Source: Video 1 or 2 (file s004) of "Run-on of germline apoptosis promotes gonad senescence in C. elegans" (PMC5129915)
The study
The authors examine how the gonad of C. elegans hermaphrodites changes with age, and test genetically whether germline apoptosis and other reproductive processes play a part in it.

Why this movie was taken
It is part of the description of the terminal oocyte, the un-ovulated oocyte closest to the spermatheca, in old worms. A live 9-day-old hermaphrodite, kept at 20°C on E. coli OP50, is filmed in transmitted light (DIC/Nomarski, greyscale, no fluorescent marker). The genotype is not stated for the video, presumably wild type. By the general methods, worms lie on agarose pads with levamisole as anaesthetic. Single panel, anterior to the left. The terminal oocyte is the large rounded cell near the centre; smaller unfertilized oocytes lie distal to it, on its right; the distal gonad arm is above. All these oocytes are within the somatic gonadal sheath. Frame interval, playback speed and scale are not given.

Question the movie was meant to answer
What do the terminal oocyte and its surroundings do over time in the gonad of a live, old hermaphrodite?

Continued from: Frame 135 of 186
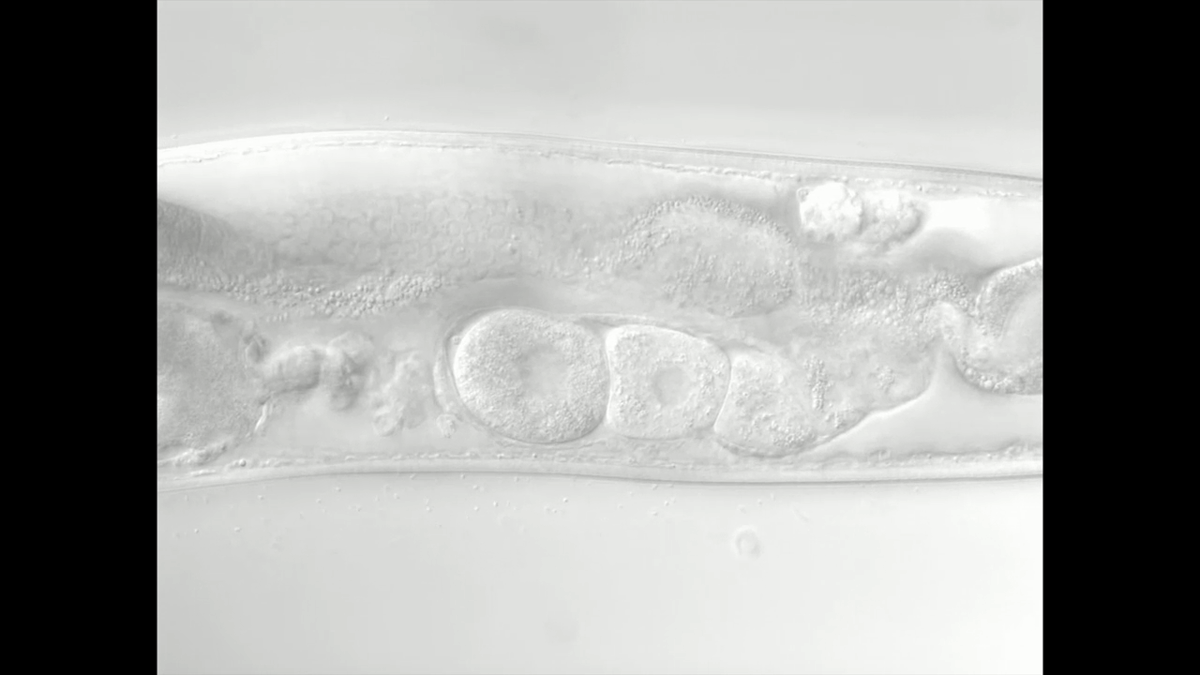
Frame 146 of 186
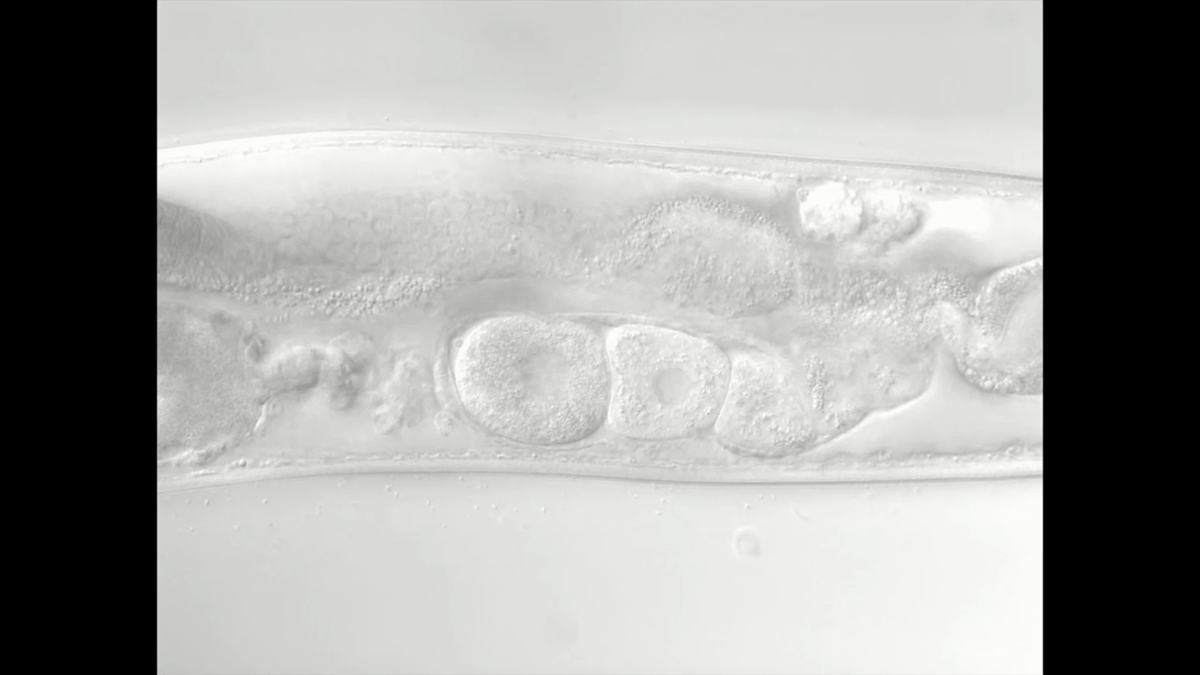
The second pull peaks and lets go, and the terminal oocyte recovers with it, again without advancing toward the spermatheca. For the first three or four frames the sheath corner is still drawn distally. From about frame 140 the small body outside the cap slides back by roughly two-thirds of the distance this pull had moved it, the ragged material returns too, and the creased sheath below begins to smooth. This pull-and-release resembles the earlier one and makes a rhythmic or spasmodic sheath contraction more likely than steady tension.

As the corner is released, the oocyte's high spermathecal crown sinks, its lower spermathecal side refills, and the shoulder beside the neighbour fills out, leaving a broad, flattened top with a slight dent. A soft cell of roughly constant volume would redistribute its contents this way. The skews are therefore reversible, not stages in a steady rounding toward maturation. The dent lies close beneath a straighter stretch of sheath, so local pressure from above or a tense patch of oocyte cortex could make it.

Cytoplasmic granules close in somewhat on the terminal oocyte's clear area, as expected if flow follows shape. Its blurred rim still leaves the envelope unresolved. The neighbour keeps its shape and distinct nucleus.

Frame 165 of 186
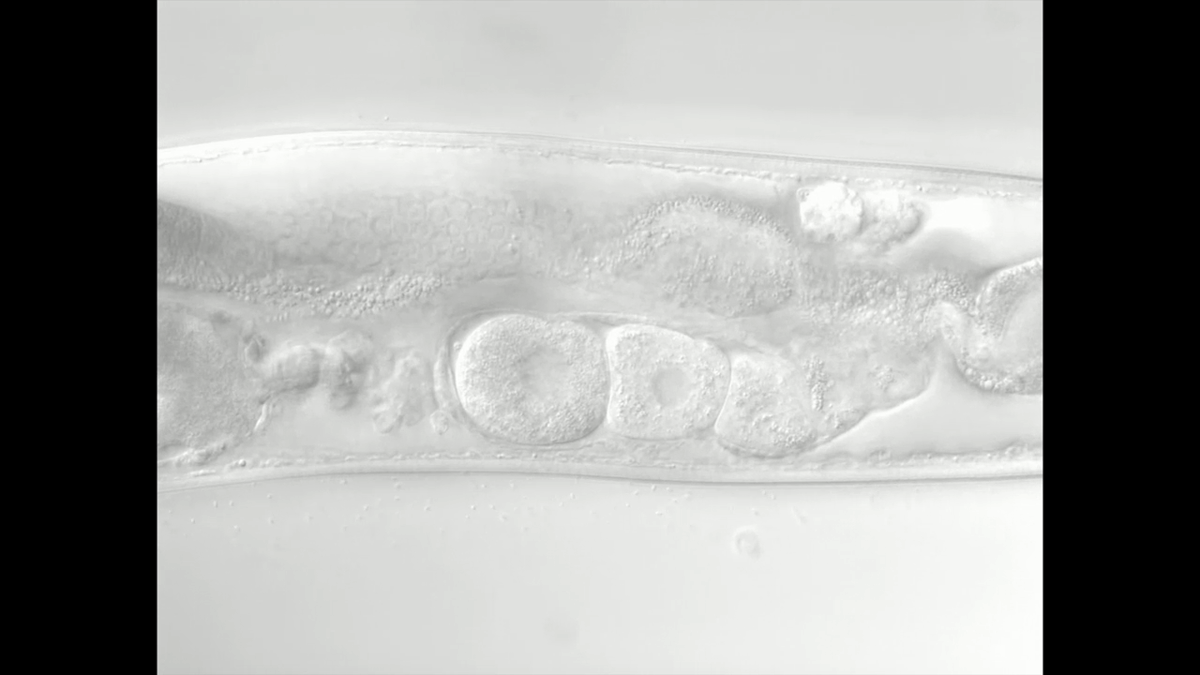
The sheath corner finishes its slow return and the terminal oocyte settles into a held shape, without advancing toward the spermatheca. The small body outside the cap creeps back to about where it lay before the second pull, and the oocyte's lower spermathecal side pushes out again into the space it leaves. As after the first pull, release ends in slow creep, with no new contraction in this interval.

The slight dent in the oocyte's top becomes a clearer notch early on and then persists, separating a rounder crown on the spermathecal side from the lower shoulder beside the neighbour. The crown draws back slightly from the sheath at its upper spermathecal corner. The sheath bridges the notch instead of dipping into it, so local pressure from the sheath looks less likely there. A lasting patch of tension in the oocyte's actomyosin cortex could hold the notch, as could a sheath fold or attachment outside this optical slice. The notch and the large pulls may therefore have different causes.

Granules shift modestly around the terminal oocyte's clear area, whose soft rim still leaves the nuclear envelope unresolved. The neighbour keeps its shape and distinct nucleus, and neither oocyte shows a clear step toward maturation.

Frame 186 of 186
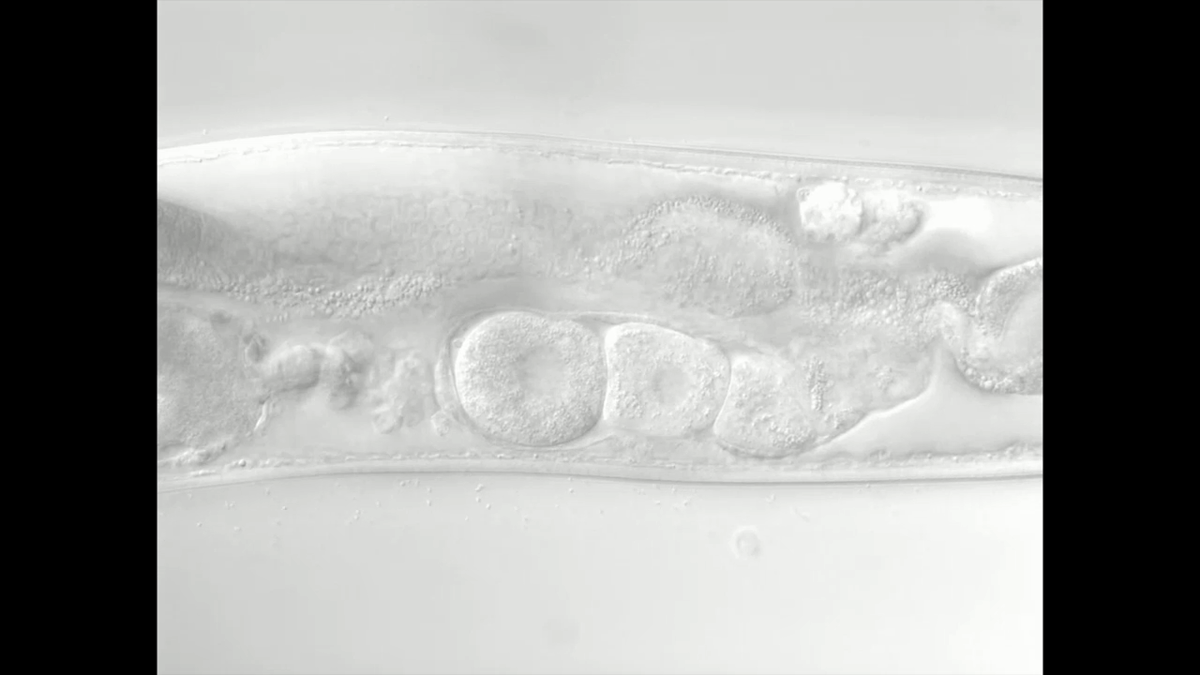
The terminal oocyte holds its notched shape for most of the interval, then abruptly becomes rounder in the last three or four frames. Its lower distal side lifts and pulls back from below the junction with the neighbour, opposite to the bulge in earlier lurches, and its crown shifts slightly toward the spermatheca. A wedge-shaped space opens beneath the two cells' junction, spanned by a loose strand of sheath.

The neighbour is pulled up as well: its lower near corner lifts and sharpens, so adhesion or shared sheath probably transmits force between the cells. At the other end, the small body outside the sheath cap starts to slide distally again, with the cap moving down, as at the start of the two earlier pulls. A new sheath pull could therefore be beginning, this time with its effect concentrated at the junction. The open space shows that the sheath in this slice is not pressing on the cells from below, so contraction of the oocyte's cortex also remains possible there. The neighbour's nucleus remains but looks fainter, perhaps from focus.

Granules now form a more even ring around the terminal oocyte's clear area, whose envelope stays unresolved. One late rounding cannot establish maturation. Across the movie, this held-back oocyte is repeatedly pulled and released, yet is never ovulated.

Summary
In young hermaphrodites, sperm-derived MSP triggers oocyte maturation, and contractile sheath cells help draw the spermatheca over the oocyte (PMC6473838). By day 9 self-sperm have probably run out, which would leave the terminal oocyte waiting. The frame interval is unknown, so times are frame numbers.

The terminal oocyte stays in its sheath throughout and is never ovulated, but it is repeatedly deformed. Small shape changes come first, involving the neighbour and third oocyte as well (frames 25–55). Then come two larger episodes. In each, the sheath cap and a small body attached outside it are drawn distally along the oocyte within about eight frames (68–76 and 131–139), by about 8% of the oocyte's width in the first, while the oocyte skews. Each is followed by release: about half the displacement is lost by frame 91 after the first, and nearly all by about 155 after the second. A notch persists in the oocyte's top (165), and the cell abruptly rounds as its junction with the neighbour lifts (183–186). The body wall and distal arm stay almost still. Spasmodic sheath contraction explains the two large episodes best, though the oocyte's own cortex may contribute, especially to the notch.

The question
The movie answers the question partly. It shows clearly that the terminal oocyte in this old worm is retained but not static: it is pulled, held and released (compare 68, 76, 91, 138 and 155). Its contents move, the neighbour is pushed and freed, and the sheath below it creases during each pull and smooths afterwards. The companion movie of a second 9-day-old worm also shows an oocyte region that moves in bursts. No ovulation occurs.

The movie does not directly report which tissue generates the force, whether the nuclear envelope is intact, or how fast events occur. Levamisole could alter sheath activity, and two old worms without a young control cannot show that this behaviour is caused by age.

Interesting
First, structures outside the oocyte move as far as the oocyte's own edge during the pulls (76, 138), and toward the oocyte, not toward the spermatheca. This could mean that the old sheath still makes ovulation-like contractions that fail to deliver the oocyte. I am fairly sure of the coordinated motion and moderately sure of the cause. Imaging labelled myosin or calcium in the sheath, without levamisole, and depleting myosin in sheath and oocyte separately would test it.

Second, the terminal oocyte's clear area has a softer rim than the neighbour's nucleus, and its shape follows the cell's deformation (74, 91). It could be a swollen or deformed nucleus, or granule-poor cytoplasm after envelope breakdown, as in an endomitotic oocyte. Less distinct oocyte nuclei have been described in old worms (PMC3378273). I am unsure which applies. Nuclear-envelope and histone markers with z-stacks would distinguish these.

Third, germ nuclei remain visible in the distal arm throughout while the oocyte row is short and tapers into shrunken gonad. Oocyte growth, rather than germ cell number, may be limiting. My confidence is low from one slice. Counting germ cells, apoptotic corpses and oocytes with age, and restoring sperm by mating, would test this.

